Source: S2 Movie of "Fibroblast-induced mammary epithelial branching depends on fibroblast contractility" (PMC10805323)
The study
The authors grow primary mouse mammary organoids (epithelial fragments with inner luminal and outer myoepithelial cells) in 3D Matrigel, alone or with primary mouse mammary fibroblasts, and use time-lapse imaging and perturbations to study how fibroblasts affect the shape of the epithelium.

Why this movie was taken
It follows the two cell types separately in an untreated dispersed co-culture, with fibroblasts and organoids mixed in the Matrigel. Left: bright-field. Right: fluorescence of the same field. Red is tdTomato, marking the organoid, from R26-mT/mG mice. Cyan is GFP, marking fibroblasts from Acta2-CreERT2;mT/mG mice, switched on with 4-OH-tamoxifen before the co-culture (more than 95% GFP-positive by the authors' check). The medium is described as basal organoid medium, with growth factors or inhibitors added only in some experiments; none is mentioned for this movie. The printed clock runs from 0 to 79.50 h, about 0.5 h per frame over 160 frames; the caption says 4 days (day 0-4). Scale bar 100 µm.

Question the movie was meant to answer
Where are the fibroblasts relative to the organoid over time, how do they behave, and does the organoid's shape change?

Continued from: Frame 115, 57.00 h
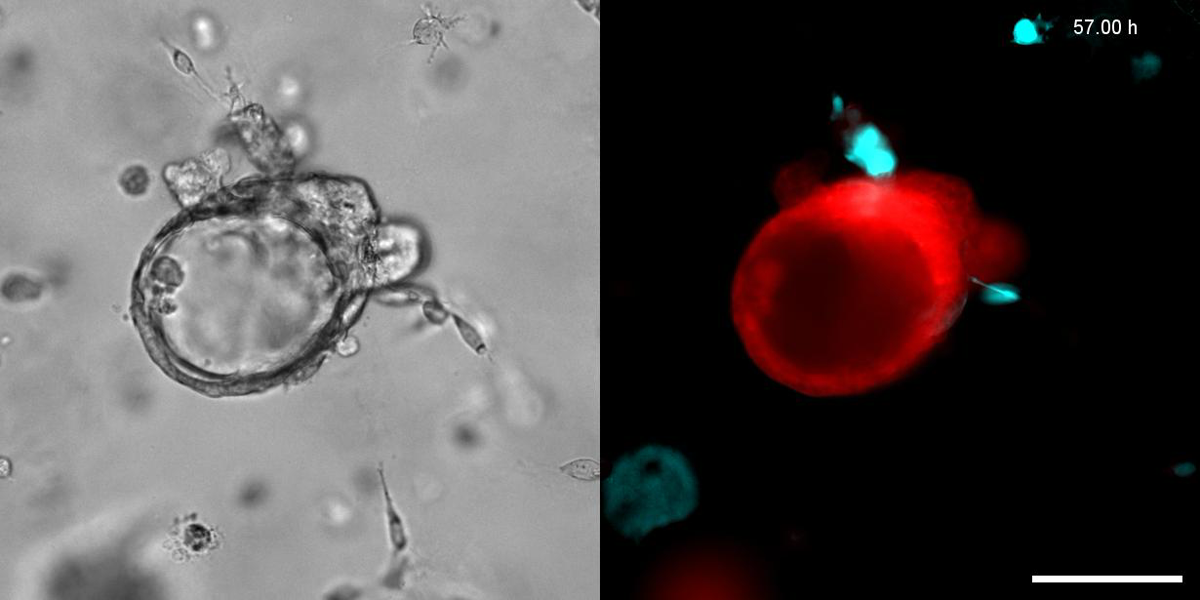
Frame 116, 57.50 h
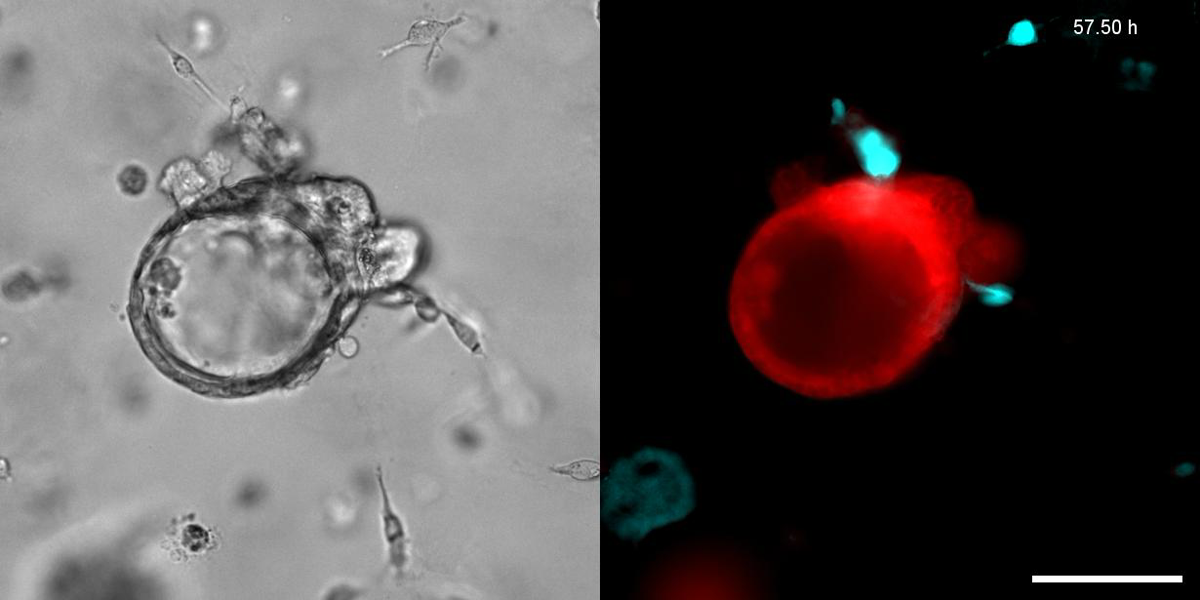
Stromal cells keep pulling themselves toward the epithelium, while the cyst itself hardly changes in this half hour. At the lobe's base, the GFP-positive fibroblast's process shortens and thickens as its body moves a few micrometres closer, while the attachment point at the fold stays nearly still. The nearest cells of the chain behind it shift inward by a similar distance, so they may be mechanically coupled. Actomyosin contraction against a firm adhesion would explain this: the small cell moves, and the much larger cyst does not. On the opposite flank, the GFP-bright mass smooths and compacts on its anchorage, and its two lobes again become hard to separate.

A distant fibroblast meanwhile changes from a rounded body with many short spikes to a stretched cell with a few long processes, showing how quickly these cells repolarise in the gel.

The lumen and outer wall show no clear expansion, and the lobe is no longer.

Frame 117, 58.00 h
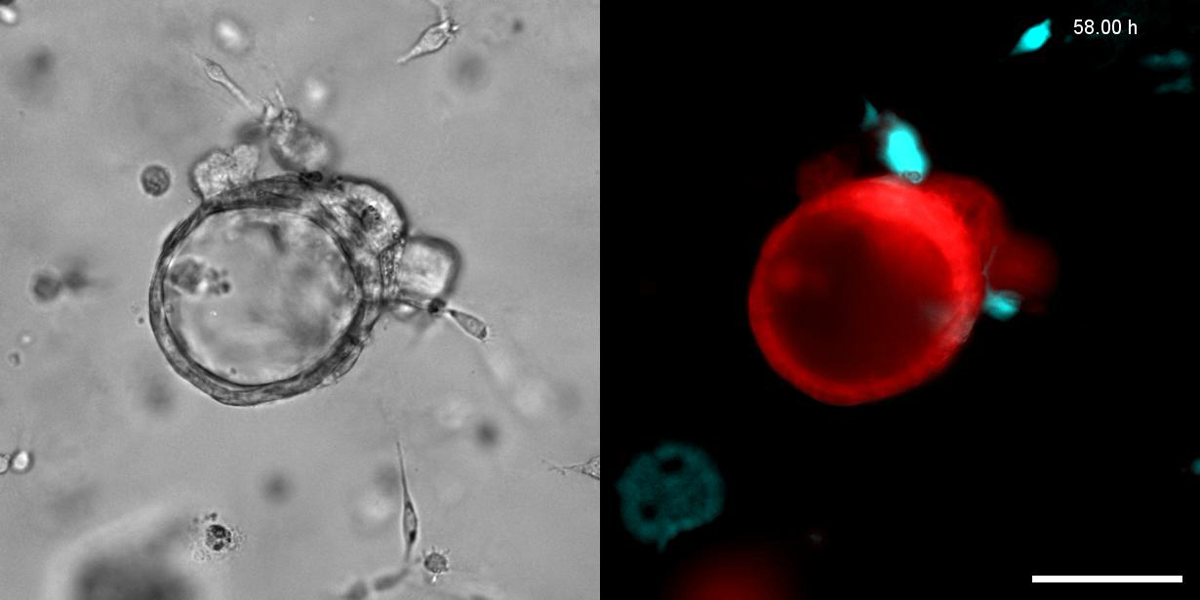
The fibroblast at the lobe's base stops hanging on a tether and docks against the epithelium. Measured against debris, because the whole field shifts, its GFP-positive body moves about 10 µm inward. Its straight process disappears as the body reaches the wall, while a finer process now runs along the fold between lobe and cyst. The non-GFP cells behind it also move inward by about 8–11 µm. This strengthens the case for contraction against a firm adhesion, with the new process probably exploring the groove.

The opposite GFP-bright mass stays anchored and compact. A faint GFP haze broadens over the cyst wall below the lobe, perhaps a flattened fibroblast outside the focal plane. Below the organoid, the slender stromal cell extends its process roughly 15 µm further toward it, still without contact.

The cyst looks slightly rounder and its lumen marginally larger, but a focus change could explain this. The lobe tilts outward a little, without clearly elongating into a branch.

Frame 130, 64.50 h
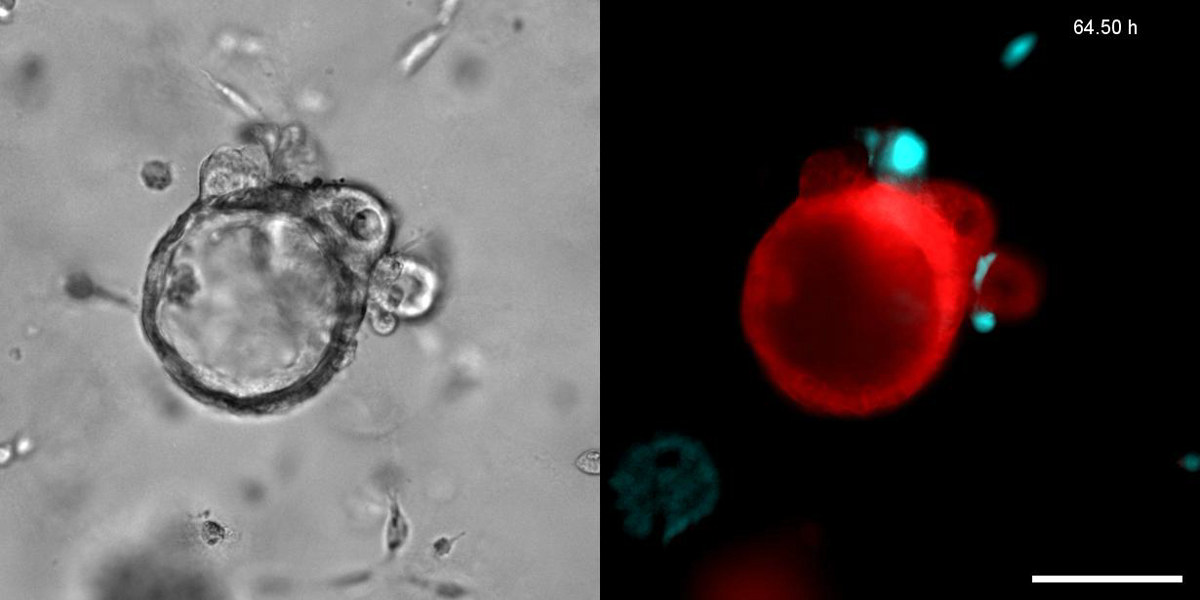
The fibroblast docked at the lobe's base now wedges into the groove between lobe and cyst. Its fine process thickens into a GFP-positive triangle by 61 h, then a flattened strip along the neck, while the part left at the base shrinks into a small round body. Adhesion to both walls probably draws it in. The GFP-negative spindle behind it shortens and is lost among the cells at the neck by about 62.5 h.

The lobe is pulled in slightly rather than lengthening. It becomes a rounder bud with a tdTomato rim and darker centre, and a neighbouring bud also shows a cavity, suggesting small lumens, though focus may sharpen them. Fibroblast constriction at the neck is plausible but unproven. The main cyst grows only slightly, to just under 150 µm across, but is displaced by more than 10 µm away from the buds, so growth alone does not explain the movement of its far wall.

The faintly tdTomato-positive body on the wall beside the bright mass fills out from an angular shape into a smooth dome, roughly 45 µm wide. Its tdTomato and broad seat suggest an epithelial bud, but an unrecombined stromal cell or small cluster remains possible. The slender cell below retracts without making contact.

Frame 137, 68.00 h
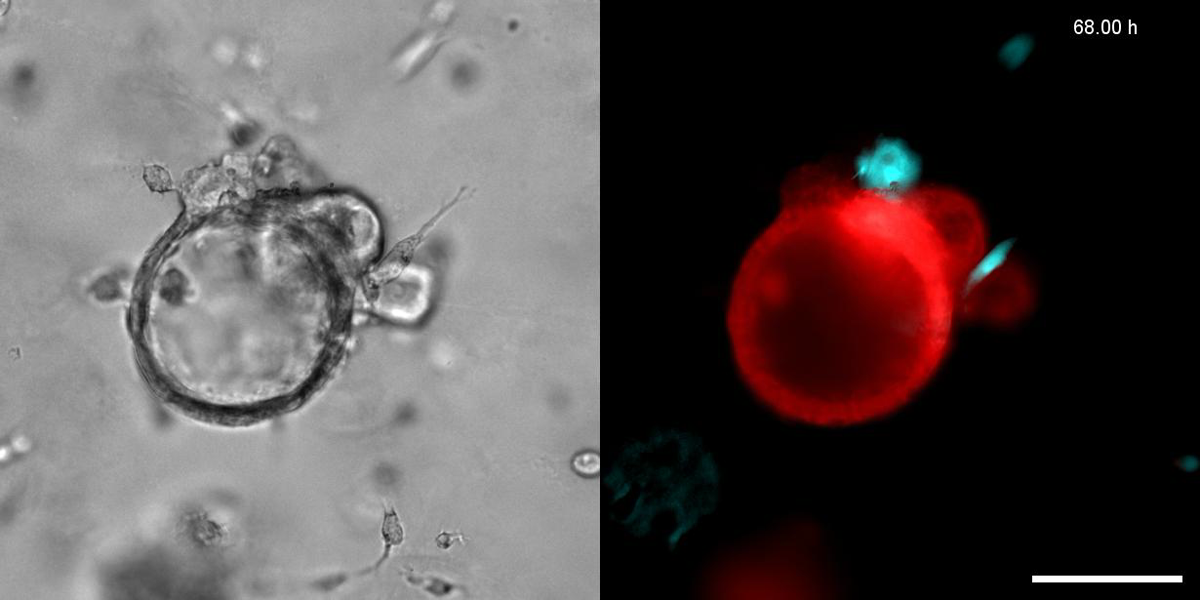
The fibroblast that wedged into the lobe's neck crawls through the groove and out the far side. Its GFP-positive front lengthens along the neck from 65 to 66 h and the small round body at the base is drawn in, so that body was probably the cell's rear. By 67 h the cell body has passed through, trailing a thin tail. At 68 h it is a spindle leaning outward, and in bright-field its leading process reaches far into the gel. The lobe stays a short, round bud, so its shape does not require this cell to fill the whole neck.

On the cyst's far side, a GFP-negative cell shortens its process and jumps nearly 20 µm toward the wall between 64.5 and 65 h, probably by contracting against an adhesion. The GFP-bright mass loses its smooth outline for a ruffled, spiky one. The dome beside it becomes ragged and flatter, making my epithelial-bud reading less certain.

The cyst shifts slightly away from the buds, with little clear growth.

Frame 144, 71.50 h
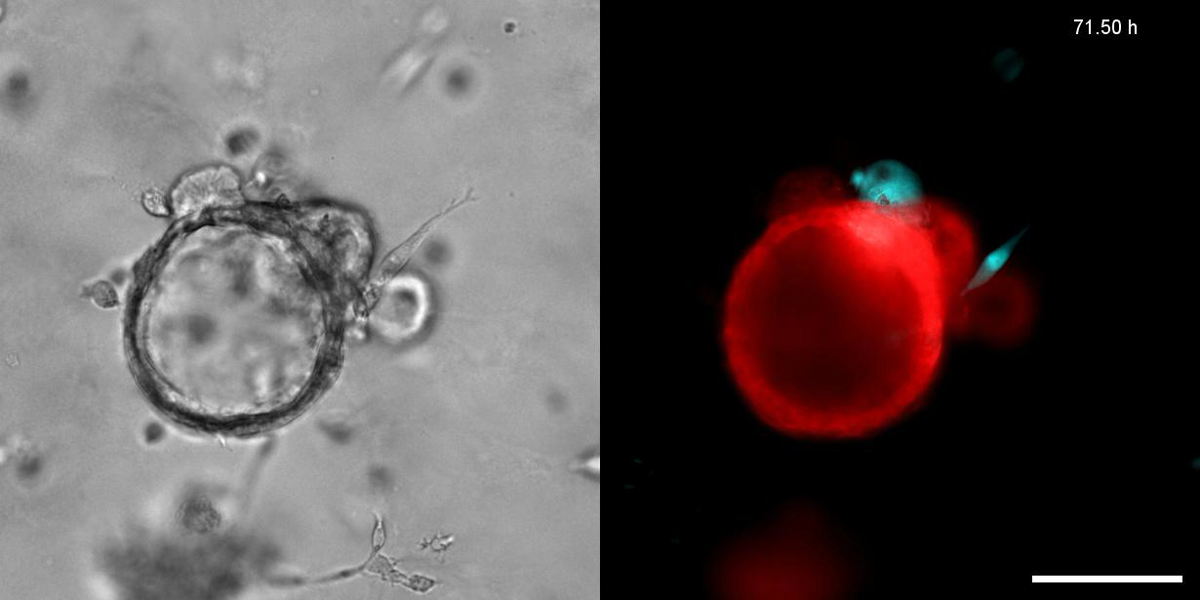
The fibroblast that crossed the groove now stalls, still anchored. Its GFP-positive body hardly travels while its outer process thins into the gel and its rear stays beside the buds, splaying slightly at 70.5–71 h. The cyst meanwhile is displaced about 10 µm away, toward an out-of-focus tdTomato-positive mass below whose outline becomes spiky, so the gap between cell body and cyst widens. This fits opposing adhesions holding one cell under tension. The bud on its cyst side draws in slightly rather than lengthening, again arguing against outward pulling of a branch.

On the other flank, the GFP-bright mass loses its spikes, rounds and settles as a smooth cap against the wall, probably through actomyosin contraction and adhesion. GFP dims in several cells around 69 h, suggesting a focus or imaging change more than cell loss. The dome beside it becomes smooth again, so its raggedness was transient and an epithelial bud remains plausible.

The cyst shows no clear growth. Its luminal clump fades from the wall by 71.5 h, perhaps drifting in fluid. Far below, GFP-negative stromal cells join into a branched chain.

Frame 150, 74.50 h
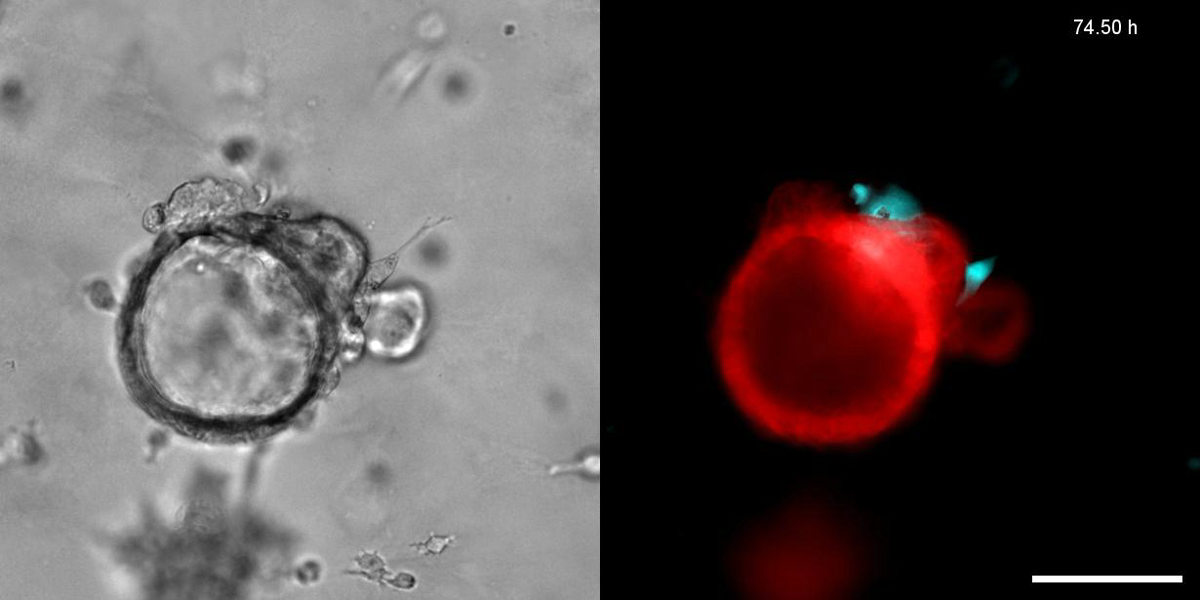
The fibroblast held between the gel and the buds now gives up its outer grip. Over 3 h its GFP-positive spindle shortens from about 60 to 40 µm and thickens into a wedge. Its body moves several micrometres closer to the epithelium, while a thin, branched process still reaches into the matrix. Actomyosin contraction with a weakening outer adhesion would explain this. The cyst meanwhile shifts about 7 µm the opposite way, toward the out-of-focus, increasingly spiky tdTomato-positive mass below, so this cell is not dragging it outward. Debris in the gel behind the cyst moves in the same direction by up to 6 µm, as if the matrix itself were being drawn toward the mass. A strand spans cyst and mass, so traction from that side is the likelier cause; swelling of the mass would push the cyst away instead.

The GFP-bright cap flattens, mostly after 73 h, and fine GFP-positive streaks spread from its base toward the lobe, as if tightening its contact. The dome beside it turns ragged and lower again, leaving its identity open.

The buds remain short, the outermost with a tdTomato rim and dark centre, and the cyst shows no clear growth. Far below, the stromal chain breaks up around 74 h, so those links were temporary.

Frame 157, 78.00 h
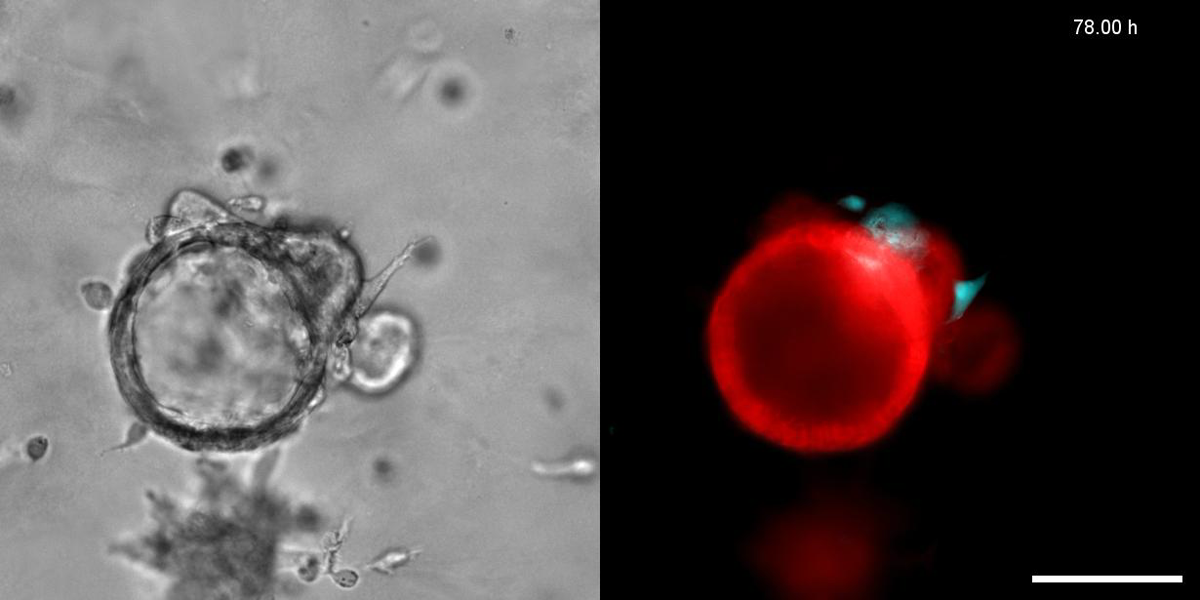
The epithelium stays an unbranched cyst, while the surrounding gel and its attached cells go on being drawn toward the spiky tdTomato-positive mass below. The cyst holds at about 150 µm across its main body and moves about 8 µm toward that mass; debris in the gel behind it moves the same way by about 5–7 µm, so cyst and matrix travel largely together. The lobe shifts inward by about 8 µm, and the outer bud slides about 15 µm along the wall. The GFP-positive wedge moves with them by a similar amount, while its process becomes a thicker, single stalk whose outer end gradually draws in. This supports a failing outer grip and weakens any idea of outward pulling. Fibroblast contraction could draw the buds in, but slight rotation of the epithelium would carry cells and buds together too.

The GFP-bright cap sinks over the lobe–cyst junction with its streaks spreading beneath it, and a small GFP-positive piece separates from it by 77 h, either a second cell or a fragment. The dome beside it sharpens into a triangle, which favours a spread stromal cell over a bud. Far below, the stromal cells regroup.

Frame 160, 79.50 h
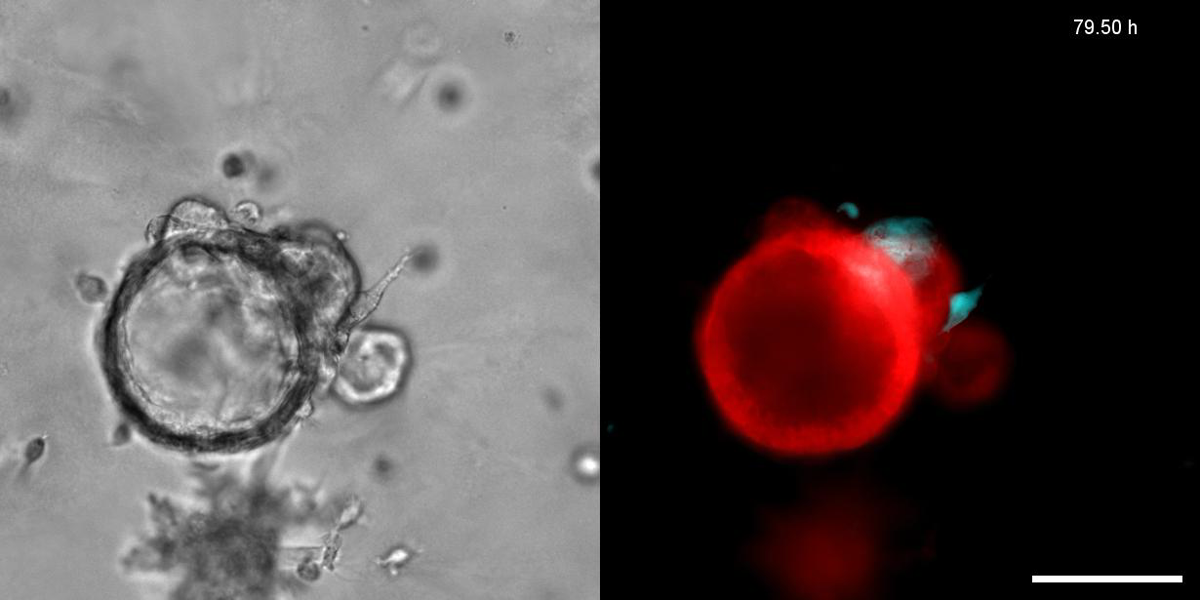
The fibroblasts end the movie holding the epithelium by broader, closer contacts, while the epithelium itself remains a cyst with short buds. The GFP-bright cap loses its rounded profile by 79 h and spreads over the lobe–cyst junction in fine streaks, probably as adhesion and protrusion outweigh cortical contraction. The GFP-positive wedge narrows into a spindle and moves several micrometres along the lobe toward the outer bud. Its stalk shortens by another 10 µm or so, so its outer grip is still giving way.

The cyst keeps its width of about 147 µm and drifts some 5 µm away from the buds, so neither filling nor fibroblast pulling is visibly reshaping it. The triangle beside the cap rounds into a dome with clearer tdTomato, which weakens my stromal reading and makes an epithelial bud plausible again. The small GFP-positive piece rounds up with its signal in a crescent, and could be a rounding or dying cell.

Over 79.5 h, fibroblasts gather, attach and rearrange locally, yet no elongated branch forms here.

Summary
Mammary epithelium self-organises in Matrigel while fibroblasts grip the gel, approach and attach to it. The fragment rounds up by about 6.5 h, before most fibroblast contact, probably through its own adhesion and cortical tension. By 16.5 h fibroblasts flatten on its surface. A lumen opens from about 19 h and is distinct by 31.5 h, with an asymmetric lobe beside a GFP-positive fibroblast. That fibroblast loses GFP and breaks into blebs by 39 h, yet the lobe persists. Fluid filling, probably with growth, expands the structure to about 190 by 150 µm by 57 h; enlargement then slows, and the main cyst levels off near 150 µm across by about 70 h. Fibroblasts extend processes, detach, die, or shorten and draw close to the wall. From about 39 h, stromal bridges form on two flanks. One fibroblast docks at 58 h, enters the groove between lobe and cyst by 64.5 h and leaves its far side by 68 h. Over the last 20 h the cyst is drawn toward a neighbouring tdTomato-positive mass. By 79.5 h it carries short, rounded buds, with a spread fibroblast cap and a spindle against their bases.

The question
The movie answers partly. Fibroblast position and behaviour are clear: dispersed and round at 0 h, flattened on the epithelium by 16.5 h, then in a few changing contacts, mostly around the buds (57, 68 and 79.5 h). The epithelium never becomes fully wrapped in this plane. Its shape clearly changes, from a compact fragment to a hollow cyst (31.5 h) with buds (68 and 79.5 h). These count as budding, but none elongates into a branch. In the study's S1 movie, an organoid in basal medium without fibroblasts stays small and compact, whereas one with fibroblasts inflates to a cyst and then becomes many-lobed by about 80–95 h; in its S5 movie, the organoid with control fibroblasts becomes many-lobed, while the one with Myh9-knockout fibroblasts stays nearly round. The course here matches an early stage of the fibroblast-dependent sequence and fits a role for fibroblast myosin. In this movie buds and fibroblast contacts share one side, but which cell shapes which fold remains open, because there is one organoid, limited depth, several focal jumps and possible rotation.

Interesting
1. The fibroblast's passage through the groove (58–68 h) suggests that epithelial folds guide migration. The passage is fairly certain; guidance is a guess, since the fibroblast could also deepen the fold. Volumetric imaging with laminin labelling, and acute myosin inhibition or ablation of that cell, would separate these. The earlier death of a fibroblast at the lobe's base was a natural ablation: the lobe outlasted it, although other fibroblasts soon reached the lobe.

2. Many spindle-shaped cells show neither GFP nor tdTomato (57 and 68 h), although intact mT/mG cells should normally express one. They could be fibroblasts too dim for this display or focus, or cells with a silenced reporter. Their presence is clear, their identity uncertain. Rescaled stacks and staining for GFP, tdTomato, PDGFRα and vimentin would test this.

3. From 58 to 79.5 h the cyst is displaced about 50 µm toward the out-of-focus tdTomato-positive mass, and debris in the gel behind it moves roughly half as far in the same direction. The mass becomes spiky by 71.5–79.5 h and a strand spans the gap. It is probably a second organoid, branching or covered with stromal cells, and cell traction may be contracting the matrix between the two. The displacement is clear; the identity and the force are guesses. Beads in the gel, three-dimensional imaging and cutting the strand would test them.

